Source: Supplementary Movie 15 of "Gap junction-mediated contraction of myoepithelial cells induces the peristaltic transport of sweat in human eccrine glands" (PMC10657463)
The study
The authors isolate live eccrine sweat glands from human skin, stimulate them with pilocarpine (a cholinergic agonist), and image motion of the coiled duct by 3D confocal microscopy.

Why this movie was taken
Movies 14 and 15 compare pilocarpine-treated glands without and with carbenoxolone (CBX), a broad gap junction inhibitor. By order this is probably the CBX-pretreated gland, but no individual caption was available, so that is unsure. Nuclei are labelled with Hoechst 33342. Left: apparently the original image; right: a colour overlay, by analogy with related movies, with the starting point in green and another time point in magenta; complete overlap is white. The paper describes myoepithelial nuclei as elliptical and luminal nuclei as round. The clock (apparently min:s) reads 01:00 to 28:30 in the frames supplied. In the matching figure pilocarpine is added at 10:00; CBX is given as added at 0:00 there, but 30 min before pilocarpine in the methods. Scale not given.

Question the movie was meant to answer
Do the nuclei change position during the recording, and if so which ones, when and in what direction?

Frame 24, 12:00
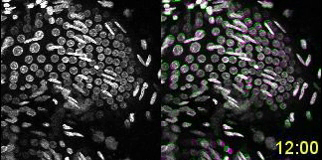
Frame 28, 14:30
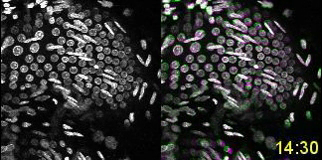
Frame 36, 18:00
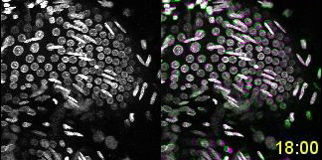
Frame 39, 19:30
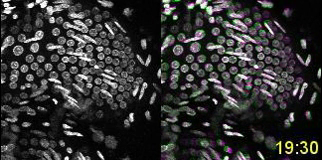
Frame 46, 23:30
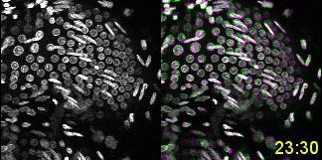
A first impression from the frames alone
A single large luminal nucleus compacts without fragmenting, starting within minutes of the probable pilocarpine addition. Seen: the nucleus is round and speckled through 10:30, tilted and oval by 12:00-13:00, angular and brighter by 18:00, and small, dense and notched from about 22:00. Its equally large neighbour stays round and speckled, so a shared focus change is an unlikely cause. The earlier notes report nearly conserved total Hoechst signal. Known: secreting cells can lose volume when they lose K and Cl, and dying cells condense chromatin; karyorrhexis would break the nucleus up, and no break-up is seen in 16 minutes. Inference: either one cell responded to the agonist with strong, unrecovered volume loss, or a stressed cell is dying. The onset matches the agonist, but a single cell cannot show causation.

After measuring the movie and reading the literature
Two neighbouring sweat-gland nuclei shrink and brighten
In one drug-blocked human sweat gland, 2 of 52 measured round nuclei, close neighbours, shrank by roughly 20-30% in outline and brightened over about 10 minutes; the cause was not tested, and local cell stress is a better guess than a shared response to the sweat-inducing drug.

What caused the change could not be tested: there is no z-stack, death marker, cell-volume dye or unstimulated carbenoxolone gland in these files.

The movie shows nuclei of an isolated human sweat-gland coil pretreated with the gap-junction blocker carbenoxolone and then given pilocarpine. The first reader saw one large luminal nucleus become small and dense. That change is real in projection. Its outline falls by about 33%, or 20% with a fixed threshold; mean Hoechst signal rises 47% and summed signal stays within 2%. Its equally large neighbour stays constant, which argues against focus, bleaching or display scaling.

It is not alone. A smaller nucleus 13 pixels away does the same: area -32%, mean +33%, sum -9%. They are 2 of 52 scored round nuclei. Because the scan recovered only 5 to 8 of 12 artificial compactions in this movie, and a loosest cut adds a third uninspected candidate of 71, further cases may have been missed. Neither nucleus breaks up by 28:30.

The link to pilocarpine is loose. The large nucleus falls steeply from about 12:00-13:00, but its fitted onset is 9:23, before the stated addition; the small one starts near 12:40. Fifty of the 52 nuclei in the same bath do not pass the cut. No convincing case appeared in Movies 14, 7 or 16, but recall there was 3, 6 and 9 of 12, so this absence is weak, especially for the pilocarpine control.

Movies 14 and 15 very probably show the same gland: fit 0.36 against about 0.2 for flipped controls, with matching landmarks. If Movie 14 came first, the gland had already been stimulated and scanned. That order is inferred, and two results sit awkwardly with it: Movie 14's last frame fits worse (0.28) than its first, and the presumed target is smaller there (55 versus 92 px2). I did not find gland re-use stated.

Best guess: local stress or early condensation in two neighbouring luminal cells (about 50%). Secretory volume loss (about 25%) and tilt or squeezing in a projected view (about 20%) remain open; both nuclei grow more elongated, although both axes shorten.

The paper reports displacement only. Fig 8b appears to contain the large nucleus with a green rim and magenta core, unremarked. The Supplementary Information PDF was not opened. Condensation of stressed cells, sometimes reversible, is known. What is new is the setting alone, in one gland, so interest is low.

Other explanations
1. Muscarinic salt and water loss shrinking these cells, about 25%. For: the steep fall follows 10:00 by 2-3 min. Against: 50 of 52 scored nuclei do not pass the cut; the target's fitted breakpoint is 9:23, before the stated addition; the second starts about 3 min later; no clear case in Movie 14 (recall only 3/12). No unstimulated CBX gland is available.
2. Tilt, squeezing by neighbours or depth change in a projected or rotated view, about 20%. For: the paper rotates z-stacks and exports a plane of interest, 2 um steps; target eccentricity rises 0.35 -> 0.53 and the small one's 0.28 -> 0.50; the fixed-threshold loss is only about 20%. Against: both axes shorten, mean rises, neighbours are stable. Not excluded without z data.
3. Focus drift, bleaching, display scaling or compression, about 5%. Against: flat neighbour and global mean.
4. Signal passing from the first cell to the second: allowed by proximity and lag, but n=2, the nucleus at (58,30) is similarly close and unaffected (57 -> 60 px2), and CBX is present. Cannot be told from shared local damage.

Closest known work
Nearest opened: PMC10329692 - stressed SH-SY5Y and other lines show cell shrinkage and nuclear condensation by Hoechst, reversible before cytochrome c release. Same: condensation of live stressed cells without required break-up. Differs: ethanol, glutamate or MPP+, hours, cell lines, death pathway measured.
PMC9359995 (opened; only the abstract passage was returned usefully): chromatin compaction precedes caspase-3 activation and nuclear shrinkage in cultured neurons. Differs: neurons, nucleosome imaging, death measured.
PMC10657463 (source, opened): same movie, displacement only.
PMC8184882 (not opened, abstract): Hoechst assay of nuclear condensation and fragmentation. PMC12244954 (not opened, abstract): carbenoxolone 0.5-32 uM protects PC12 cells; here the dose is 1 mM.
Left as new: only the setting, two neighbouring luminal nuclei in one live human eccrine coil. Seven searches returned no such report.

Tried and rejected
'Single nucleus': rejected, a second neighbour does the same. Shared focus or bleaching: rejected. Hits at Movie 14 (68,109) and Movie 16 (80,225): a crowded spot beside bright bars and a place with no distinct nucleus. First implanted control failed (0-1 of 10) and was not used; the corrected, slightly stronger implant gave moderate recall. The pre-window noise estimate in a check (SD 1.36) was spoiled by outliers and not used. Exact lock to the agonist: not supported.

